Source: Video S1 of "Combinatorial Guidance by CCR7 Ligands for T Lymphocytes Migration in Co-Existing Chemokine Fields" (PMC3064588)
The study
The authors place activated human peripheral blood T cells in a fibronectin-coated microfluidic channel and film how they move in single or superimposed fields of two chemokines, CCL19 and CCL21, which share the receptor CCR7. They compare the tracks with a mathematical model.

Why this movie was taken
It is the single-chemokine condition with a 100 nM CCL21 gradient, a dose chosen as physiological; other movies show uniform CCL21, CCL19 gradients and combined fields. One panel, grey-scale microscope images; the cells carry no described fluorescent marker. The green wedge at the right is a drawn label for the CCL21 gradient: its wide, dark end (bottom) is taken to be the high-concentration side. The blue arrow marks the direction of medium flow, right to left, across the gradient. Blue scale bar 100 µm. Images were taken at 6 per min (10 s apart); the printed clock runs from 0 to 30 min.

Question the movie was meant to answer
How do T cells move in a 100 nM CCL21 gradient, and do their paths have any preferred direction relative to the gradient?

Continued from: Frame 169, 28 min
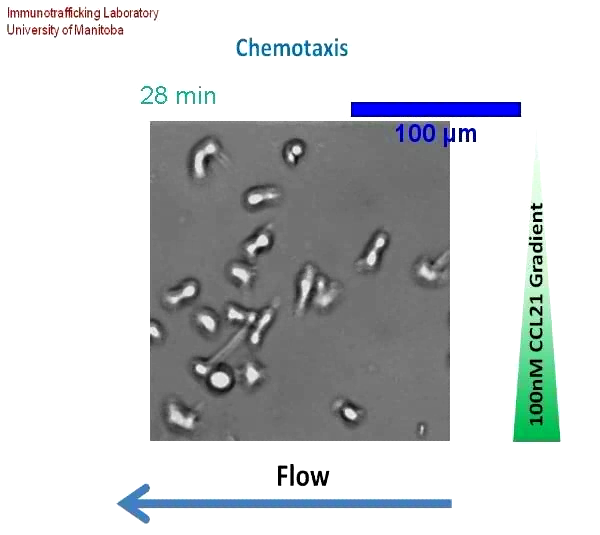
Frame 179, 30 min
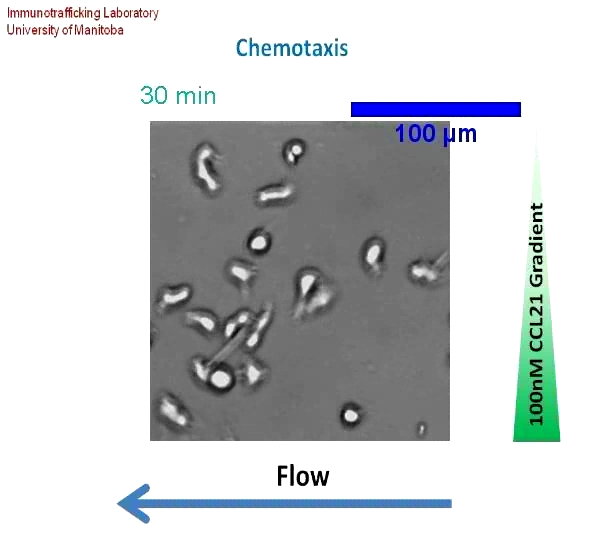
T cells end the half hour still gaining, turning and losing polarity individually. The downstream edge cell at the low-CCL21 side completes its turn: it uncurls until its leading end is about 8 µm nearer the source, slightly upstream, with strands still at its rear. The isolated upstream rod draws in its rear by about 5 µm, probably through myosin, then puts out a faint protrusion toward the source.

Other cells abandon their axes. A two-lobed cell midway along the gradient rounds up within about a minute, leaving a thin strand pointing away from the source, and the solitary cell near the source withdraws its down-gradient protrusion and rounds up in place. Rac-driven fronts there have probably collapsed. The cell crossing the bridging tail swings to lie along it, so contact guidance regains hold, while the upstream crawler advances another 7 µm against the flow.

Overall, CCL21 attraction looks real but partial; only full tracks could measure it.

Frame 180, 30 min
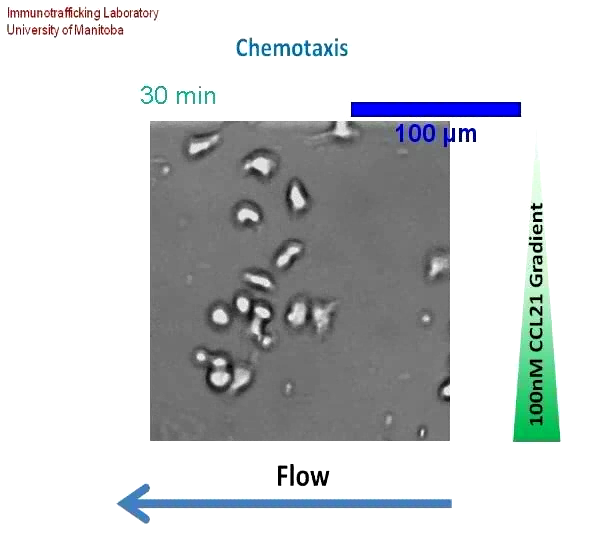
The T cells did not make this change: nearly every cell switches position and shape at once while the clock stays at 30 min. The arrangement matches the start, with the ragged cell beside its neighbour, the arched cell and the tailed cell at the low-CCL21 edge all back. It is not an exact copy of the opening image, since passing cells differ, so an exposure from just before or around the start has almost certainly been spliced in. It shows no mass reversal, detachment or new response to CCL21.

Seeing start and end together still helps. The large round cell in the clump occupies the same spot in both, to within 2 µm, so it probably stayed firmly attached for the half hour without migrating. Around it, compact cells have given way to several elongated or tailed ones, consistent with polarity developing on fibronectin. The clump is not simply displaced downstream, again arguing against passive drift. Endpoints cannot match each migrating cell or measure bias, so the evidence for partial CCL21 attraction is unchanged.

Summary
Activated T cells grip fibronectin, probably through integrins, and move by extending a front and releasing a rear. In T cells generally, CCR7 can bias Rac-driven actin toward the better-stimulated side, while myosin retracts the rear. No such molecule is visible here.

From 0 to 3 min, cells polarised faster than they travelled. By 5-6 min, several had compact fronts and long tails. From 8 to 18 min, cells in weak CCL21 made the steadiest gains toward the source, while many further up the gradient forked, stalled or stayed anchored. The slender cell's tail released in steps, mainly around 12 and 18 min. From 18 to 23 min, clumped cells shifted along a neighbour's tail and the formerly ragged cell reversed its axis. From 24 to 30 min, cells gained, turned or rounded up individually. Opposed movements along the flow and stationary cells argue against general drift. The cell image at the last note is a start-time exposure, not an endpoint. After it the film holds on the authors' drawn tracks.

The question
Yes, there is a partial preference for high CCL21. The film closes with seven drawn tracks, all marked as toward the gradient. Over 30 min the low-CCL21-edge cell gains about 74 µm up the gradient and the once two-lobed cell about 49 µm. The slender cell gains about 40 µm by its drawn track, and the cell above it about 26 µm. The small elongated cell gains about 40 µm by 14 min, then crawls upstream and loses about 10 µm. The curved cell is also marked as toward, but gains only about 3 µm while moving 33 µm downstream.

The drawn tracks leave out cells that went the other way. The compact cell above the clump and the ragged cell's neighbour each end about 19 µm down the gradient, and the large round cell does not migrate.

The uniform-CCL21 movie gives a comparison. Cells followed automatically there for at least 10 min show no clear drift along the same axis (-0.08 µm/min, 95% range -0.26 to 0.08, 43 track segments). Here they drift toward the source at 0.45 µm/min (0.04 to 0.97, 15 segments). The bias is therefore probably more than persistent random migration. The sample is one small field, and with only the segments of 15 min or longer the range includes zero.

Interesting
1. The five cells that start in weak CCL21 gain about 36 µm on average, and those further up much less. Saturated CCR7 is one explanation, but naive human T cells in another device steered best at 80-120 nM of a tail-less soluble CCL21 (PMC10562802), so a 100 nM gradient may not saturate them. Crowding, anchored tails and smaller relative steepness near the source are rivals. Confidence is low. Test it with sparse cells, several doses at matched relative steepness, and a reporter of CCR7 signalling.

2. The formerly ragged cell repeatedly switches between forked fronts (16 min), then builds a front at its old rear (23 min). Competing Rac zones sharing limited actin could do this, with CCR7 only biasing the contest. I am confident of the switching, but not of the mechanism. Test it with Rac and myosin reporters, then by photoactivating Rac in one lobe.

3. A long tail bridges cells in the clump (16 and 23 min). A neighbour stretches along it toward the source at 21 min, then retreats by 23 min. Tails may serve as tracks that override CCL21. Confidence is low to moderate, because overlapping cells obscure identities and contraction could look similar. Test it by labelling membranes in mixed colours, varying cell density and blocking integrins such as LFA-1.

